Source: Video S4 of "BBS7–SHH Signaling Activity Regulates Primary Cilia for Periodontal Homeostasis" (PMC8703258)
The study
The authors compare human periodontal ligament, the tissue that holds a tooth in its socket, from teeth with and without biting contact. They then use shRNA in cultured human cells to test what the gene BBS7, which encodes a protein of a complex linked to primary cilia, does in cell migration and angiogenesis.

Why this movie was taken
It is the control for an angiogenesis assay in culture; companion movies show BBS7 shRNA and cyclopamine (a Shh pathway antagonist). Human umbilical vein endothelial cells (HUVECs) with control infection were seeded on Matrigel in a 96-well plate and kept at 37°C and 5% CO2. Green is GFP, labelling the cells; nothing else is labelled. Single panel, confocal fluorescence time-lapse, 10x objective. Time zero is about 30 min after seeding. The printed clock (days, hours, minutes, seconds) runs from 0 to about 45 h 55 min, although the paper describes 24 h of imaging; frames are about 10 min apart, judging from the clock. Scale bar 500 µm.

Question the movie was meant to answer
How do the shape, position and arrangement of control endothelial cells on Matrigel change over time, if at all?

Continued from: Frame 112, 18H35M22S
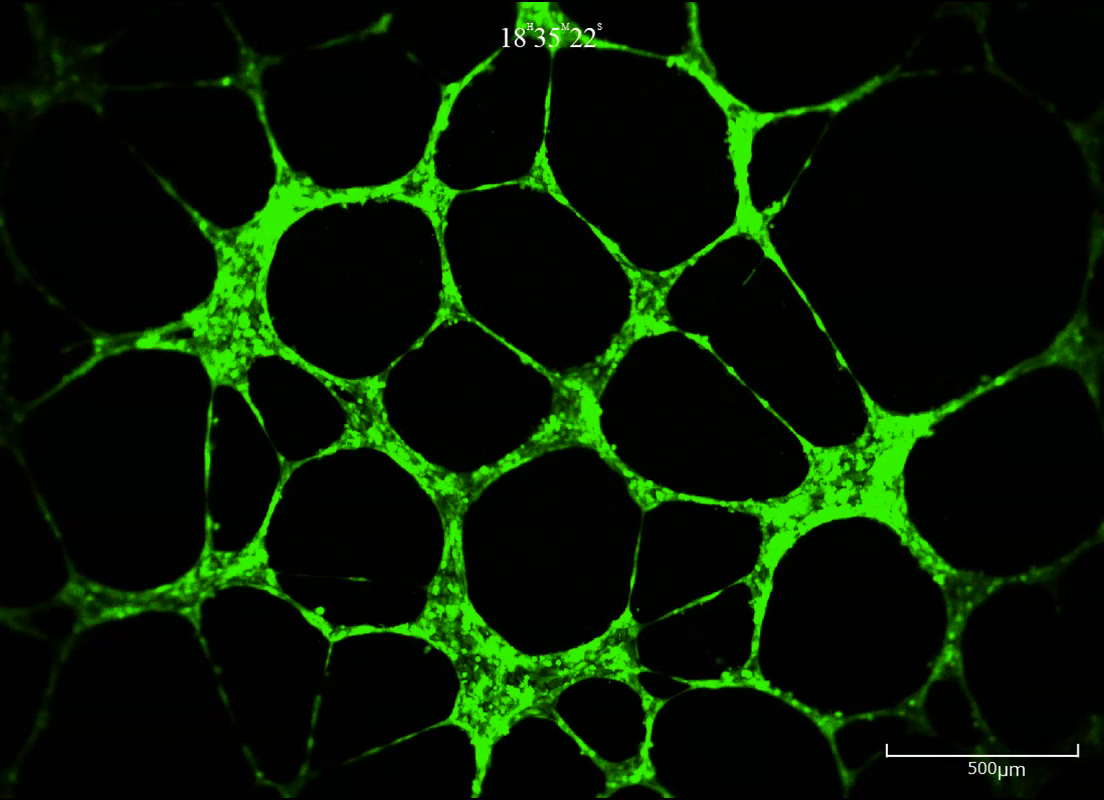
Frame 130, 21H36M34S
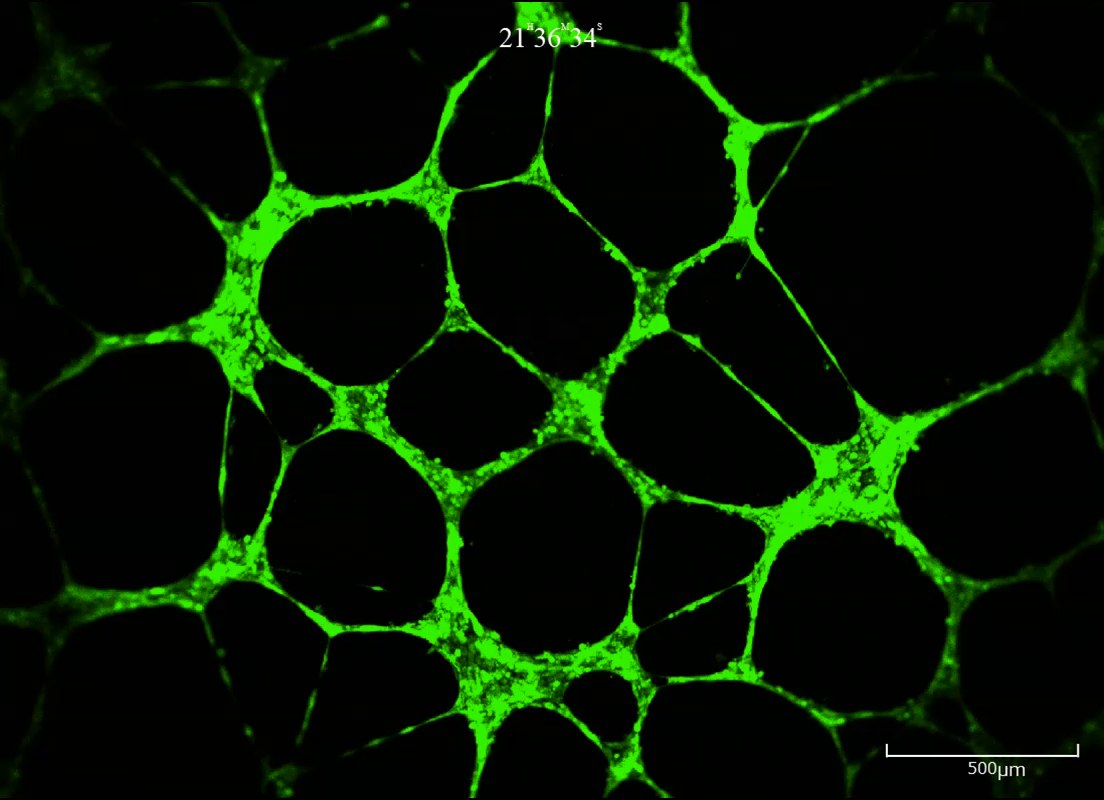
The endothelial cells keep trading small gaps for large ones by compacting and shifting whole cords, but one long-stretched link has now failed. The thread crossing the lower-left gap was still a fine continuous line at about 21 h, then parted on one side of its elongated middle cell at about 21 h 20 min. This left a short free process on the near wall and the cell alone in the gap. Its processes had probably been drawn out until tension exceeded what they or their matrix anchors could bear.

In the broad upper-left junction, cells drew in from both sides, narrowing its waist by about 40 µm and letting the round gap beside it widen from about 450 to 475 µm. Slow contraction rather than division could explain this. Tension remains uneven: the strand beside the largest gap moved another 50 µm or so inward and is closing over its small neighbour, and the long left cord shifted about 35 µm toward its smaller side. One link next to that cord has thinned to a faint but unbroken thread, probably as its cells were pulled toward the junctions.

More round cells now bead the cord margins, especially along the right wall of the round gap. They may be crowded out of narrowing cords or losing adhesion. GFP cannot show whether they are dying.

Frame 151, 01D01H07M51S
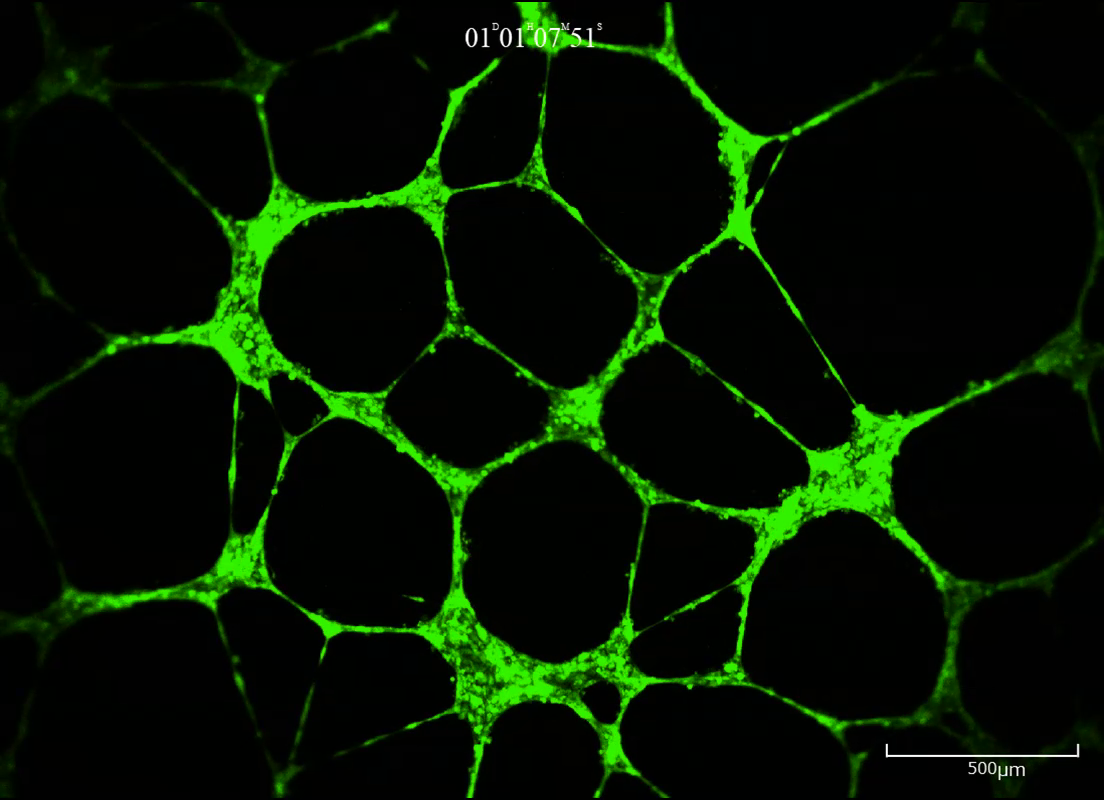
The endothelial cells are mostly refining a settled network, closing small holes and compacting nodes while nearly all long links hold. Cells around the hole in the lower central junction drew steadily inward, shrinking it from about 190 to 100 µm. The strand beside the largest gap moved roughly 50 µm more over its small neighbour, reducing it to a sliver. Cells of the right-hand junction are packing tighter, and the gap below it widened by about 30–40 µm as its left cord shifted toward smaller gaps. Probably the same uneven traction still favours large gaps.

The cord between the two large lower gaps has narrowed sharply, as though its cells were being drawn into the junctions at its ends. The faint link beside the long left cord remains traceable without recoil, so it probably held.

Free ends are being cleared. Below the cord beside the largest gap, a short process with a round tip shortened until the tip reached the cord at about 23 h, so it retracted. In the lower-left gap, the stub of the broken thread faded back to the near wall, while its former middle cell moved roughly 90–100 µm the other way, toward the narrowing cord. One-sided release of tension, with a dim tether still pulling it, probably explains this better than free migration.

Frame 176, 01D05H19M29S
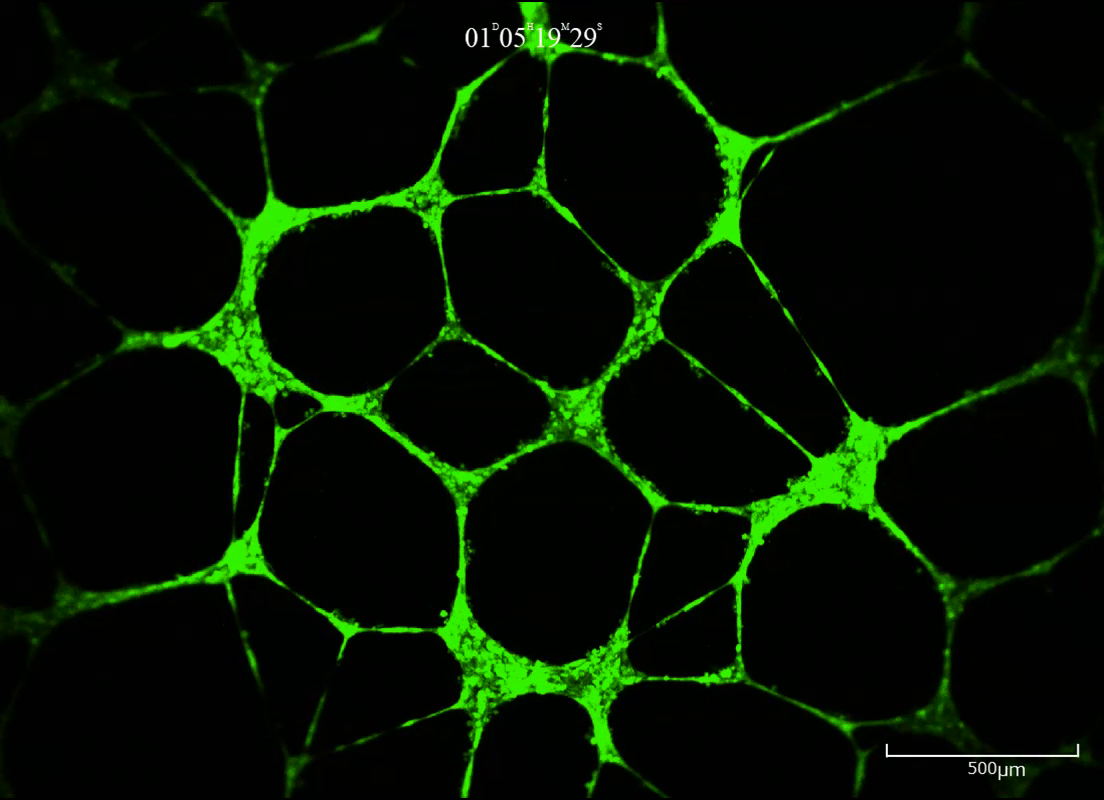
The endothelial cells are still compacting the junctions and sealing small holes, while the long links mostly persist. In the lower central junction, cells squeezed the 100 µm hole to a slit by about 27 h and closed it by 28 h, probably because tension brought opposite walls close enough to adhere. Cells at that junction's left margin withdrew roughly 50 µm, and the thin-walled node beside it followed, suggesting that traction passes along the connecting cord. The right-hand junction also narrowed by about 35–40 µm.

The lone cell left by the broken lower-left thread kept moving toward the nearby junction, rounded up at about 27–28 h, and now sits as a round body at the junction's edge. It was probably pulled there as its last process shortened; rounding without visible respreading means it may be attached to the network without having rejoined it.

Thin links are losing bulk without visible recoil. The cord running down to the right-hand junction has dim stretches between elongated cells, and the thread in the small gap below that junction is faint at one end, so GFP cannot confirm continuity. The sliver beside the largest gap narrowed further but remains open.

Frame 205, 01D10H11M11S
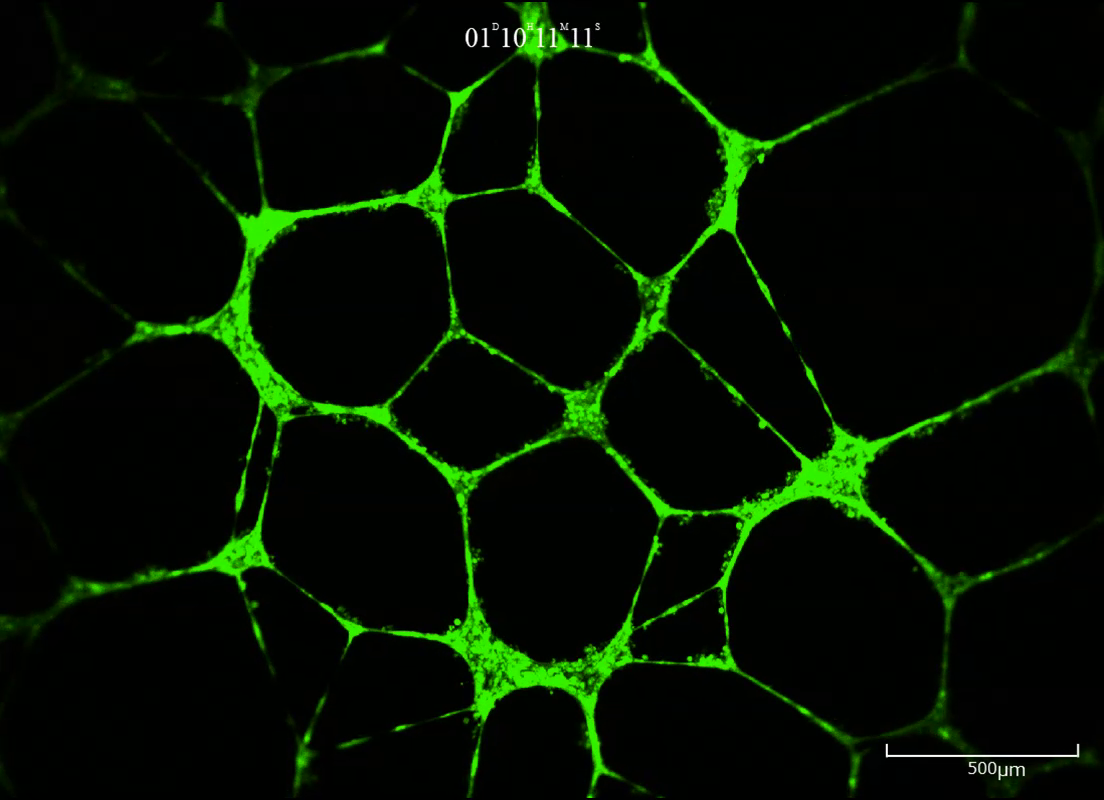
The endothelial cells are still condensing their junctions, with cords following the nodes as these shrink. The lower half of the broad upper-left junction narrowed from roughly 140 to 90 µm. Its displacement pulled the two threads below closer together at the top, and the small triangular hole beside it shrank gradually to a trace. Cells at the right-hand junction also drew inward, and the left cord of the gap below shifted about 35 µm toward its smaller neighbours, so traction still favours large gaps.

The sliver beside the largest gap was lost differently: its outer strand shortened to a small bright body at the upper cord. Probably its lower attachment failed and the last cell retracted, rather than the walls zippering.

Elsewhere, elongated cells now span the previously faint end of the thread below the right-hand junction, so that link probably held. Neighbouring cords are thinner and patchier, and more round cells bead their margins, suggesting loosening adhesion or crowding; GFP cannot show death.

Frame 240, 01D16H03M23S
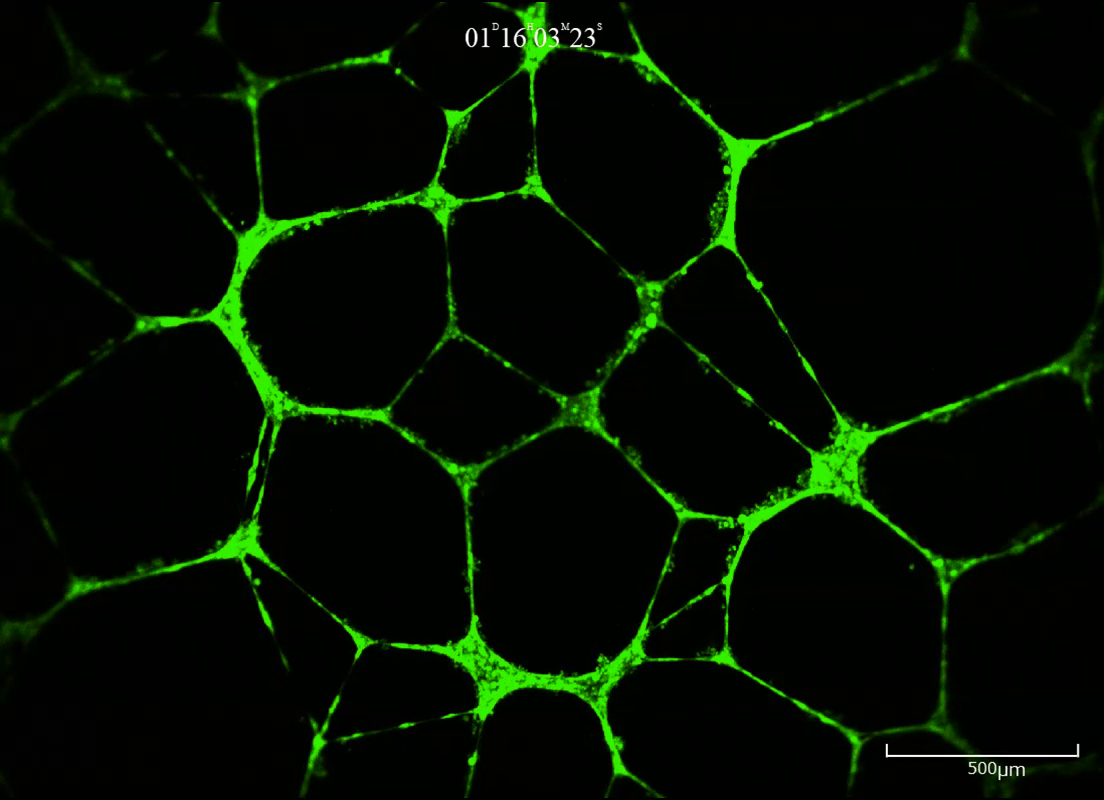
The endothelial network keeps its main links while its junctions lose bulk. Cells in the lower central junction drew down from the central gap, thinning the band between its two lobes from roughly 70 to 45 µm, and the right-hand junction pulled in its left flank. Probably residual traction moves cells into the nodes and along the cords.

Some connections are weakening. The short link left of the right-hand junction shortened as its far vertex moved roughly 50 µm toward it, and from about 37 h small round bodies cluster at its beaded end; continuity there is uncertain. The central node and adjoining cords dimmed gradually while shedding-like round cells accumulated on margins. Cell loss, thinning, falling GFP or focus drift could explain this, and GFP cannot establish death.

Elsewhere, the paired threads below the upper-left junction converged further, consistent with early zippering. At lower left, the horizontal thread is now traceable to the neighbouring cord, supporting a tether, whereas the steep one's lower half has faded from view and may have parted.

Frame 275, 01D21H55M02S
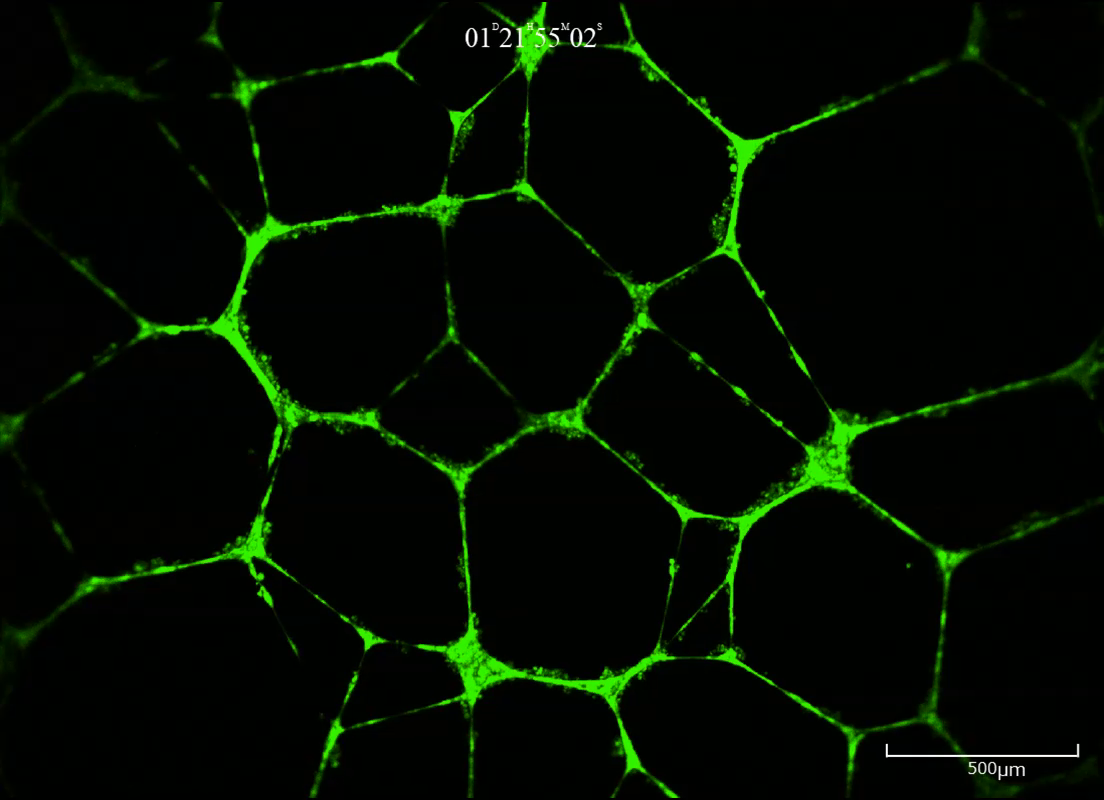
The endothelial network persists to the end of the movie, but its junctions keep losing bulk. In the lower central junction, cells drew steadily into the left lobe and the small right one, leaving the band between them a cord roughly 25 µm thick. The central node collapsed from a broad patch to a flattened vertex, probably through residual traction plus some cell loss, since round cells still bead many margins. GFP cannot separate death from detachment.

Links show opposite fates. The beaded link left of the right-hand junction regained a continuous line by about 41 h, with the round bodies now along its side; either a narrow break healed as its ends were drawn together or a dim process had held throughout. The paired threads below the upper-left junction have zipped together over their lower half, while the upper halves still form a narrow fork. In contrast, the thread left of the small quadrilateral gap thinned as a cell on it rounded up, and its upper half is now barely visible. The steep lower-left thread remains an open-ended spur, its opposing stub has gone and cells near its root have rounded, so it has probably parted. Links around the central node also faded. Control cells therefore form a lasting mesh that still coarsens and thins late.

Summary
Endothelial cells on Matrigel turned a crowded layer of separate cells into a connected mesh, probably by pulling on the gel and on each other through integrins, actomyosin and cell–cell junctions. In other work, contractility tears such a cell–gel layer into widening holes, cells and gel move together, and epithelial cells and fibroblasts form similar patterns (PMC6834294), so the mesh need not depend on an endothelial programme. At 0 h most cells were round, with a few spindle cells edging small gaps. By about 3 h they had formed a perforated sheet, and by 5–9 h they had withdrawn into cords and broad junctions. The rim of one isolated gap slowed from roughly 15 to 5–6 µm/h by then and later crept at 2–3 µm/h until about 35 h, suggesting near but not complete force balance.

From 9 to 29 h the mesh coarsened: large gaps gained on small ones, neighbouring strands zipped together, small holes closed and junctions condensed. Many links that looked broken were only dim and later proved continuous, but one long thread did part at about 21 h. From 29 to 46 h the main mesh persisted while cords and junctions thinned, some links faded, and round cells accumulated along margins. Summed GFP signal fell by more than half after about 11 h, mostly because the area covered by cells shrank. Compaction, some late cell loss, bleaching or focus change could explain this; GFP showed neither forces nor junctions directly.

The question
Yes, they change greatly. Control cells go from mostly round (0 h) to elongated along cords and gap rims (from 3 h 21 min, clear by 9 h 22 min). They move from an uneven layer into cords and junctions enclosing polygonal gaps. In the central field, distinct gaps fall from about 30 at 3 h 21 min to 19 at 15 h 54 min, 15 at 29 h 19 min and 12 at 45 h 55 min, while their median width rises from about 160 to 470 µm and the cords narrow.

The movie answers clearly for arrangement and partly for individual cells, because dense GFP-filled cells can rarely be tracked or outlined. It shows one field, lacks the first 30 min and shows no lumens. The companion movies form sparser, more broken networks, but they also start with fewer, rounder cells, so density and starting state could contribute to any apparent effect of BBS7 or Shh.

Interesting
Large gaps grew at their neighbours' expense: the largest widened from about 555 to 780 µm between 7 and 16 h, while the small one inside it shrank. Unequal cord tension could drive this. I am confident of the pattern, less of the cause; laser-cutting cords and measuring recoil, or inhibiting myosin with blebbistatin while tracking beads in the gel, would test it.

Links were more often merged than broken. Parallel strands zipped into single cords, as in the central gap by 13.5 h and partly below the upper-left junction by 46 h, whereas the lower-left thread parted at about 21 h and its middle cell was drawn across the gap and rounded up. Tension plus adhesion could simplify the mesh without rupture. I am fairly confident; a brighter membrane label would settle which dim links are continuous, and blocking VE-cadherin after the mesh forms would test the adhesion.

Round cells beaded the margins from about 11.5 h, increasingly after 21 h, as junctions thinned. They could be dying, extruded or crowded out. The accumulation is clear, its meaning uncertain; annexin V and propidium iodide imaging, nuclear tracking, and refreshed medium or caspase inhibition would distinguish these.

